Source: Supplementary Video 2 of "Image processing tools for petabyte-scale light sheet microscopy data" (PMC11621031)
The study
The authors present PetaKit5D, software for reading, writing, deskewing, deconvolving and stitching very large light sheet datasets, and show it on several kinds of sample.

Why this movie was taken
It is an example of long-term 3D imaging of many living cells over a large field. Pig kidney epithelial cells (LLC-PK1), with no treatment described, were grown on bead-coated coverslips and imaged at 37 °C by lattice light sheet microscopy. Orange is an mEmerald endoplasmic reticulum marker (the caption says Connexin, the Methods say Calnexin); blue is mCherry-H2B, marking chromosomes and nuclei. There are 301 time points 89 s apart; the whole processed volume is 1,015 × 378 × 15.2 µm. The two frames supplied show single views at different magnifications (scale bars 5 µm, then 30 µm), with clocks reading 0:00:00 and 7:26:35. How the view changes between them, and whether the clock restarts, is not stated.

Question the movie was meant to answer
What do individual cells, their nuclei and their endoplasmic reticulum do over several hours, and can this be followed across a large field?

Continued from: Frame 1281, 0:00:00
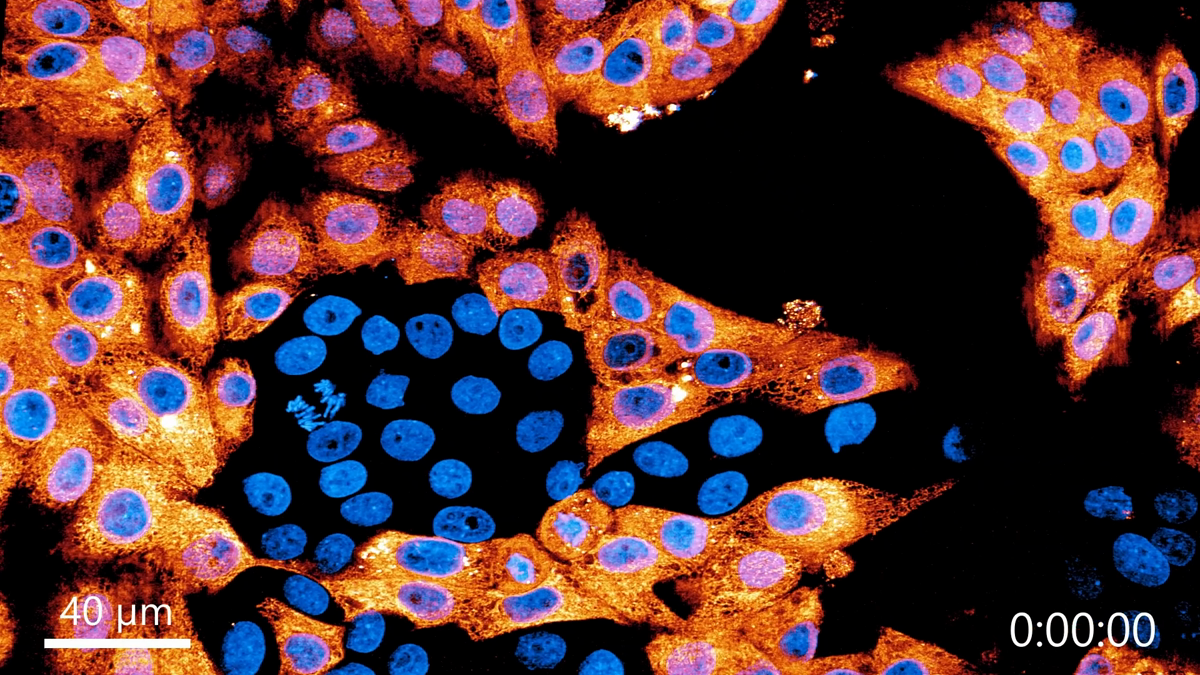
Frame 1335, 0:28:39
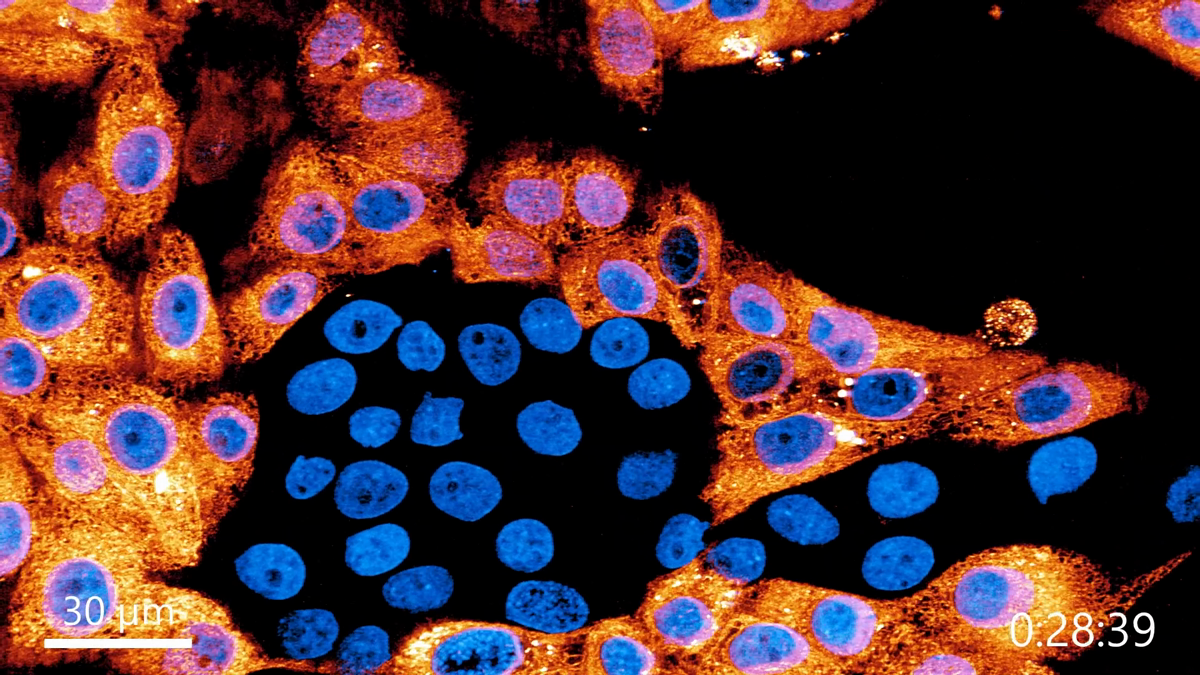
Time now runs, and the ER-negative dividing cell leaves mitosis. Its two chromosome sets move apart within about 3 minutes, compact by 11 minutes, and by 20-28 minutes have become two small nuclei. This confirms anaphase and shows that these cells complete nuclear division without detectable marker. In animal cells generally, spindle forces separate sisters quickly; nuclear envelopes then re-form, and import and decondensation swell the nuclei more slowly. An H2B-poor hole in one daughter is probably a re-forming nucleolus.

The rounded cell in the labelled strip now looks like one of two late-mitotic sisters, neither entering mitosis nor dying: its bright H2B mass and another nearby both expand into oval nuclei rimmed by ER, suggesting import through rebuilt envelopes.

As these cells leave mitosis, others enter it. By 0:28 one ER-negative nucleus and one ER-rimmed nucleus in the adjoining strip have gathered their H2B into coarse clumps inside still-oval outlines, as in prophase.

The nipple-like H2B protrusion persists on its nucleus, favouring a stable bleb over chance overlap. The granular ER-positive body stays rounded beside the free edge, consistent with a dying cell's remnant.

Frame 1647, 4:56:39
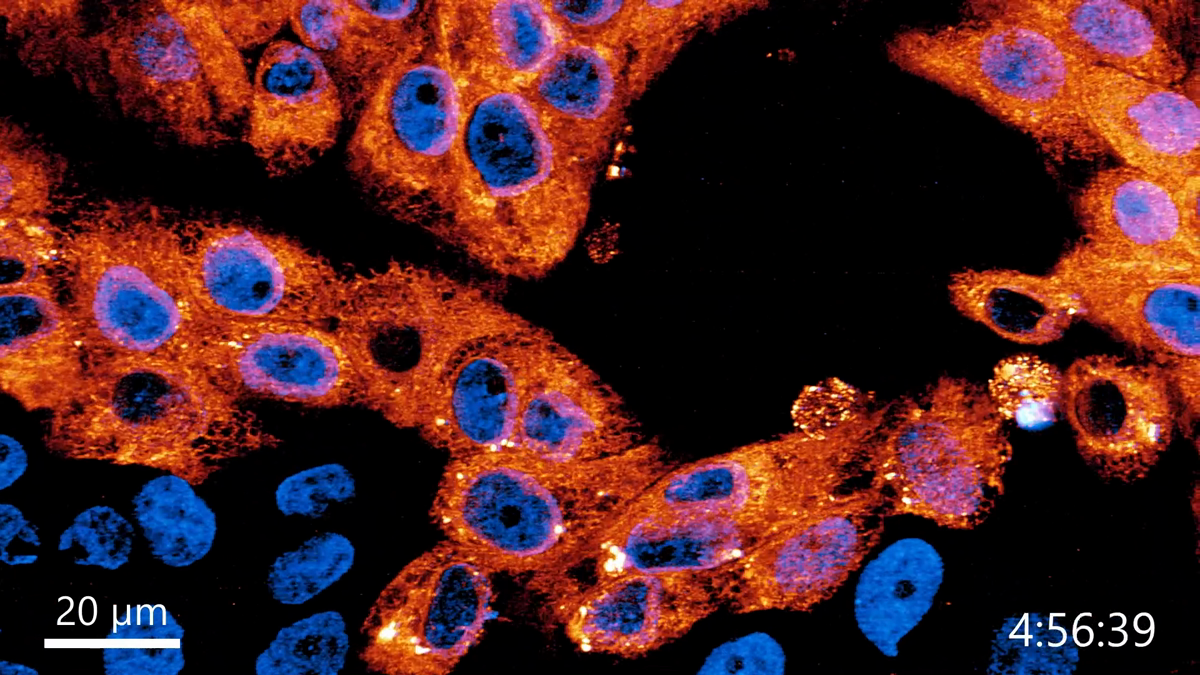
The epithelium keeps proliferating while its patches close in on one another. The ER-negative group produces three anaphases, at about 0:55, 2:42 and 3:34. In the labelled strip, one cell shows the whole cycle of its envelope: chromatin condenses inside an ER rim until 1:38, the rim is gone by 1:42, chromosomes form a plate in an ER-free zone by 1:51 and separate at 1:59. Two rounded daughters exist by 2:04, with ER around their chromatin and rimmed nuclei by about 2:16. A strip neighbour condenses its chromosomes over the same half hour, and a cell in the upper patch divides at 4:09-4:13. Both populations therefore cycle.

One strip cell segregates badly. It has a plate at 3:21 and enters anaphase at 3:30, but H2B-positive threads still join its separated sets at 3:34, as unresolved or entangled sister DNA would. The daughters round up and regain ER rims, and one nucleus keeps an H2B spike pointing at its sister.

The gap between the upper patch and the strip narrows from roughly 25 to 5 µm, probably by edge cells spreading. The first granular body persists. A second comes into view at about 4:00 with a compact, very bright H2B mass that repeatedly vanishes and returns, as condensed chromatin turning through the section would.

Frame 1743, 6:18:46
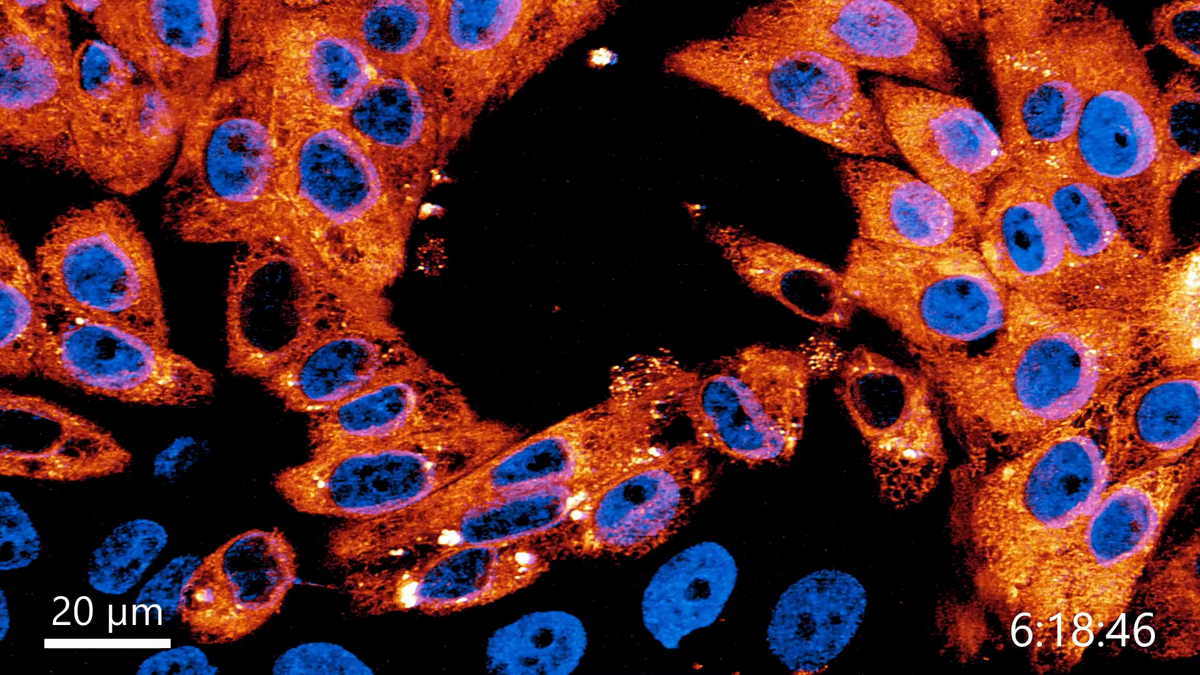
The patches now join at one place and come apart at another. The upper patch reaches the labelled strip, and by about 5:40 the two look continuous. Meanwhile, from about 5:20, the strip opens just beside this contact, leaving roughly 10 µm between former neighbours by 6:18. The left-hand cells become more compact or tapered, so cell-cell adhesion probably yielded to contractile pull while new contacts formed.

A lower strip cell also pulls away, and a fine H2B strand is drawn out from its nucleus toward the neighbour beside it. These two are the daughters whose chromosome sets were bridged at 3:34, and the strand grows from the spike that this nucleus kept. It is therefore most likely a chromatin bridge that outlasted mitosis and is being stretched as the sisters separate.

The bright H2B mass beside the second granular body drops out of view at 5:04, returns at 5:18-5:22 and flashes once more at 6:01 while the body shrinks. The chromatin was therefore not lost at its first disappearance; a dying cell's fragment moving through the section fits. The first body flattens against the strip.

Several well-rimmed nuclei stay H2B-poor, including one beside the tear whose outline becomes large and clear, as low H2B-reporter expression would leave them. No clear new division is visible.

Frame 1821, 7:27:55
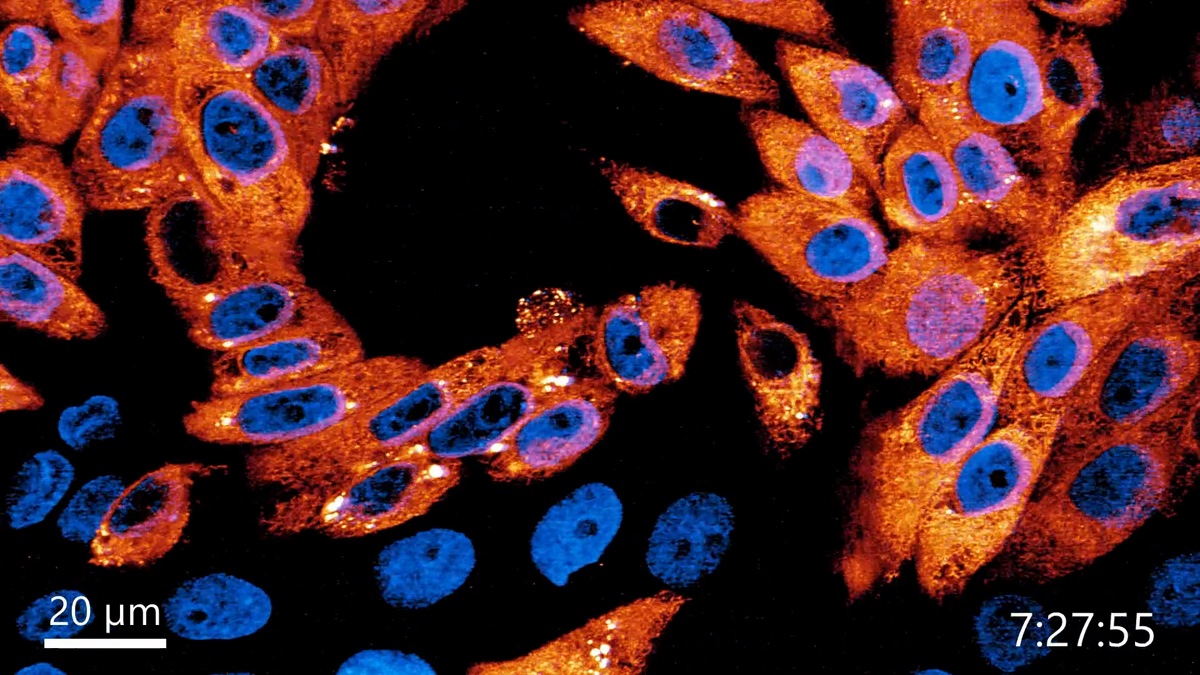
The patches hold their overall arrangement while the broken junction is cleared and the cells beside it stay apart. The second granular body persists to about 6:31, shrinks, and is no longer visible by 7:06. A small H2B spot beside it flickers at 6:36 and 6:44 and may be residual chromatin. Detachment, engulfment or leaving the section could each end this way.

Without it, nothing visible bridges the two H2B-poor cells, whose separation roughly doubles to about 9 µm. The lower one keeps an intact nuclear rim and dense ER, so isolation has not visibly harmed it. Both nuclei stay H2B-poor, again favouring low reporter expression.

The chromatin strand between the separating sisters thins through about 6:50 and is not seen by 7:10. It may have snapped, retracted or left the section; the detached sister then becomes more tapered and keeps its nuclear rim.

The first granular body bulges into the gap again, so its flattening was not respreading. One right-hand nucleus turns faint and ER-overlaid from about 7:06 without condensed chromosomes; the section probably grazes its surface. The field's shared drift is not migration, and no clear division occurs.

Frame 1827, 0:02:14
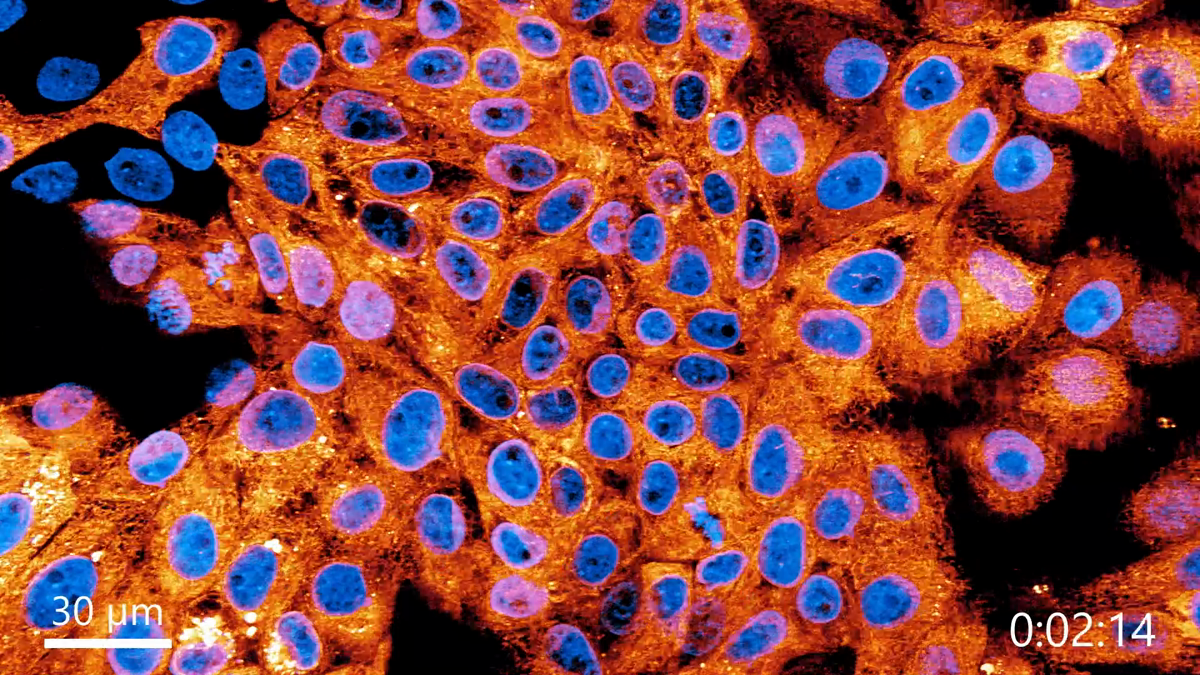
The clock has restarted on a different, wider region of the same culture: the dense colony matches one visible in the whole field at 0:00. These cells are therefore being replayed from the start of the recording, in parallel with the region just seen, and nothing here follows from 7:27.

The epithelium forms a dense colony here. Its central cells have closely packed nuclei about 10 µm long, while cells at the margins, facing gaps, have broader nuclei and more surrounding cytoplasm. This fits the earlier crowding reading: neighbours probably limit how far central cells can spread and flatten, though sectioning height may contribute.

Crowding has not stopped division. Near the lower part of the packed area, one cell holds a compact, irregular H2B mass without an ER rim, probably in prometaphase or metaphase. At the left edge, another has clumped chromosomes, probably in prometaphase, beside a nucleus whose H2B is already striped, probably in late prophase.

One large nucleus contains thin ER-marked lines, probably envelope folds or invaginations. Several marginal nuclei are uniformly overlaid by ER, most likely grazed near their surfaces.

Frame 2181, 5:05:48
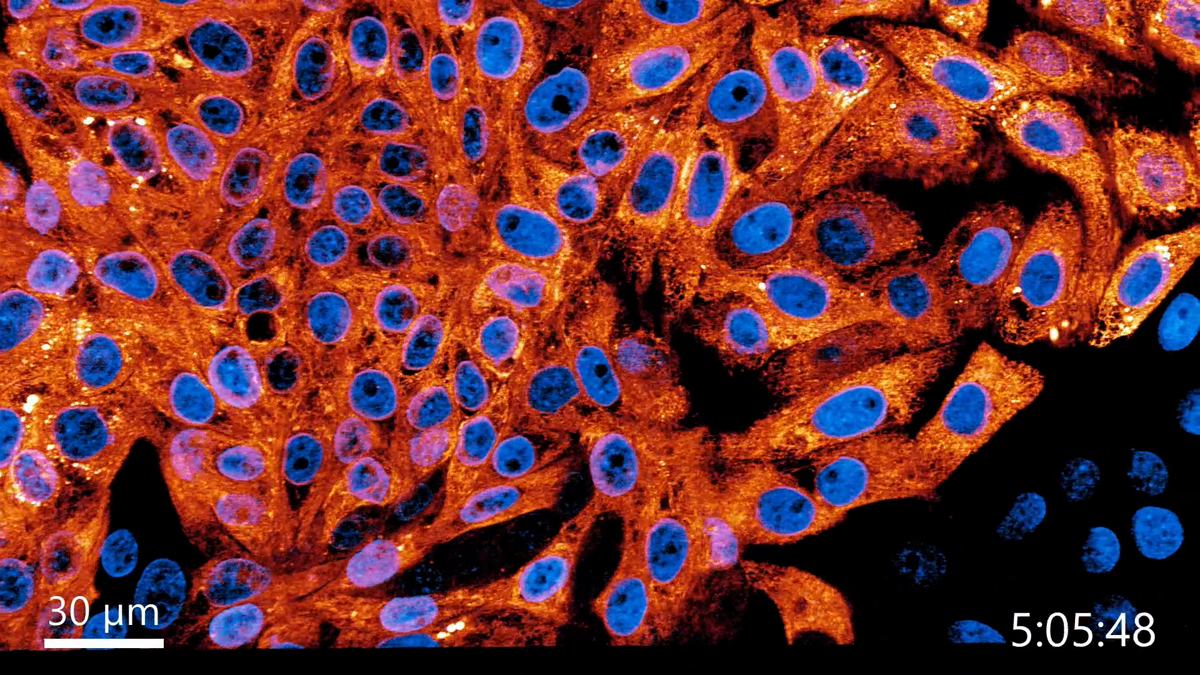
The packed colony divides in a burst and then falls quiet while its margins spread. Two cells at its left edge and one low in the packed area finish mitosis by about 0:32. Five more overlap between 0:50 and 1:28: one on the left separates its chromosomes at 1:11, one near the centre at 1:15, two near the right margin at 1:11 and 1:19, and one higher in the colony by 1:28. Their spindle regions exclude ER, and most daughters have ER-rimmed nuclei within 10-20 minutes. Further labelled cells divide at about 2:11-2:28 and 2:28-2:53, and an ER-negative cell condenses its chromosomes at 4:01-4:18. No clear mitosis follows by 5:05.

Central cells otherwise largely keep their neighbours, suggesting that crowding limits movement more than cycling. Right-hand edge cells become broader or more angular and narrow the gap beside the colony, although the shared drift is not migration. Two nuclei in one edge strip stay paired for over four hours, as adjacent sisters or a binucleate cell would.

Within the colony, a round cavity free of both markers appears by about 3:27 and enlarges to about 7 µm, probably a vacuole or fluid-filled lumen. At lower right, speckled ER-negative nuclei become fuller, probably as the section cuts deeper into them.

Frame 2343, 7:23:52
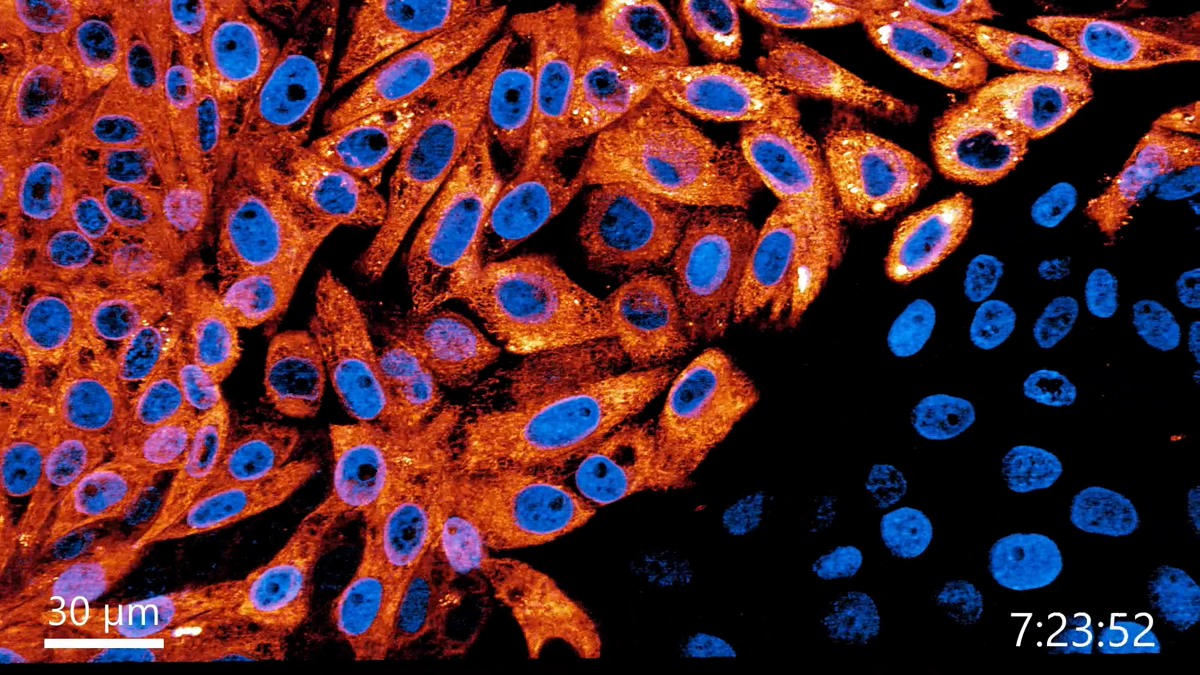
The colony's right-hand margin is reorganising: cells close one opening while losing contacts elsewhere. The cleft beneath the curved labelled cell and most of the larger central gap fill by about 6:14, with only thin ER in places, as expected of flat, spreading edges. Clefts then open between these cells and the packed colony: they are visible by about 6:31, wide by 6:49 and still widening at 7:23, probably because contractile pull exceeds adhesion there. Closing and parting are therefore successive at this margin.

The outermost labelled cell pulls in its vacuolated tips, shortening from roughly 45 to 30 µm, mostly by 6:40. Its ER condenses into a bright, compact body around an intact nucleus, suggesting lost attachment rather than death. It need not be isolated, since ER-negative nuclei lie close by and their invisible cytoplasm may border or crowd it. The earlier broadening of edge cells was therefore not general or lasting.

A marker-free, vacuole-like hole is present beside one lower strip nucleus by about 5:57, grows, then shrinks after 7:02. One ER-negative nucleus becomes smaller and coarser by 7:04 but goes no further by 7:23, so it need not be in prophase. No clear division is visible.

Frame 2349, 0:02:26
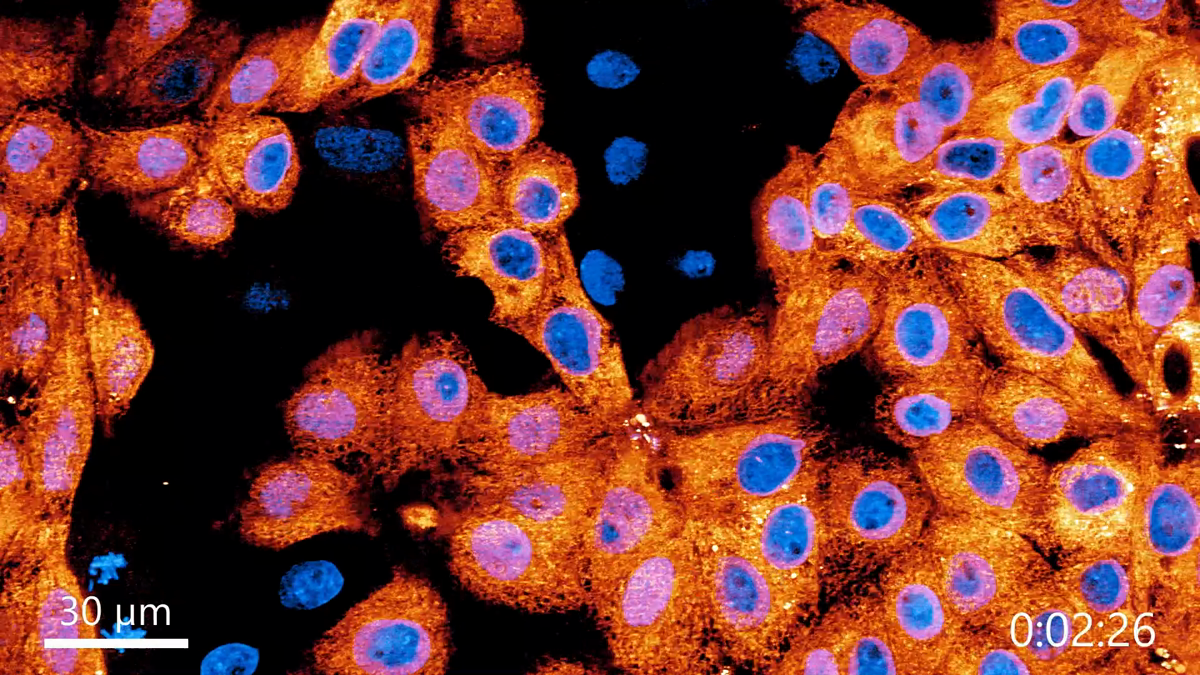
In the outgoing region, one ER-negative cell is probably entering mitosis. Within about four minutes its nucleus becomes smaller and rounder, its H2B gathers into coarse clumps, and it shifts roughly 9 µm while its neighbours barely move. Prophase with early cell rounding fits; the outcome is not recorded. The clock then restarts on other cells, so the new arrangement is a starting state.

Here, labelled cells form a broad sheet with a narrow branch between apparent gaps. ER-negative nuclei lie in those gaps, so some of that space is occupied. At the left, two ragged chromosome masses sit about 15 µm apart without visible ER, either late-anaphase sisters or neighbouring mitotic cells.

Several labelled nuclei have an ER rim much thicker on one side, probably where the section cuts a sloping envelope. One narrows to a point, perhaps locally deformed. A small ER-rich body without an evident nucleus, in an opening between cells, may be a dying cell's remnant.

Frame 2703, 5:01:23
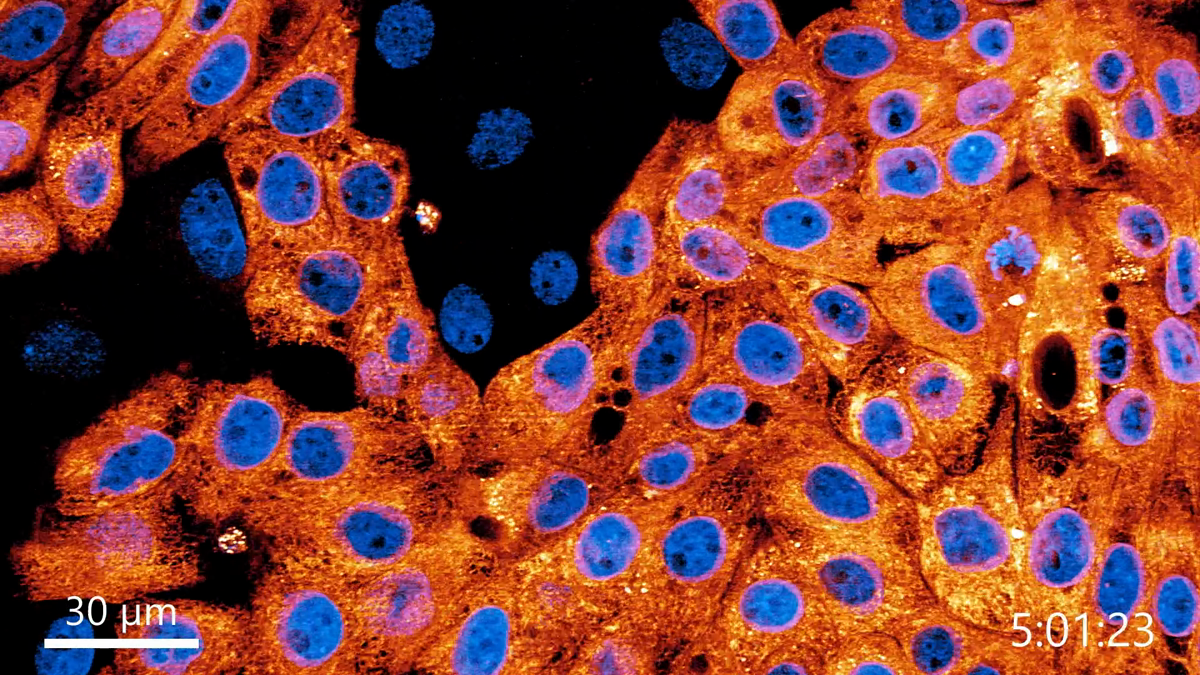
The labelled sheet keeps dividing, but one division is abnormal. The lowest cell on the branch condenses its chromatin inside an ER rim by 1:49 and holds its chromosomes from about 2:02 to 2:15 as a three-armed plate in an ER-free zone. At 2:19 three sets move apart, and by 2:23 three rounded cells have formed. This is a tripolar mitosis, so its spindle probably had three poles. Three ER-rimmed nuclei remain here at 5:01, presumably with unequal chromosome shares, as in tripolar divisions elsewhere (PMC2289843).

Other mitoses look two-way: at upper right, anaphases at 0:36 and 0:49, and at the pointed nucleus's site two separated sets at 1:36. One upper-right cell has a prometaphase-like rosette at 5:01.

A compact body bright in both channels is seen beside the ER-rich remnant at 0:32, then one lies outside the branch from 0:36, about 70 µm away. If they are the same, it drifted in; the rounded cell beside it on the branch stays in place, so that cell was not extruded. The earlier ER-rich remnant breaks into granules after 2:31, as a dying cell's remains would.

An opening in the right-hand sheet enlarges to roughly 25 µm by 1:40, then narrows to a sliver by 5:01, as neighbours probably spread across it. Vacuole-like holes appear centrally from about 3:23.

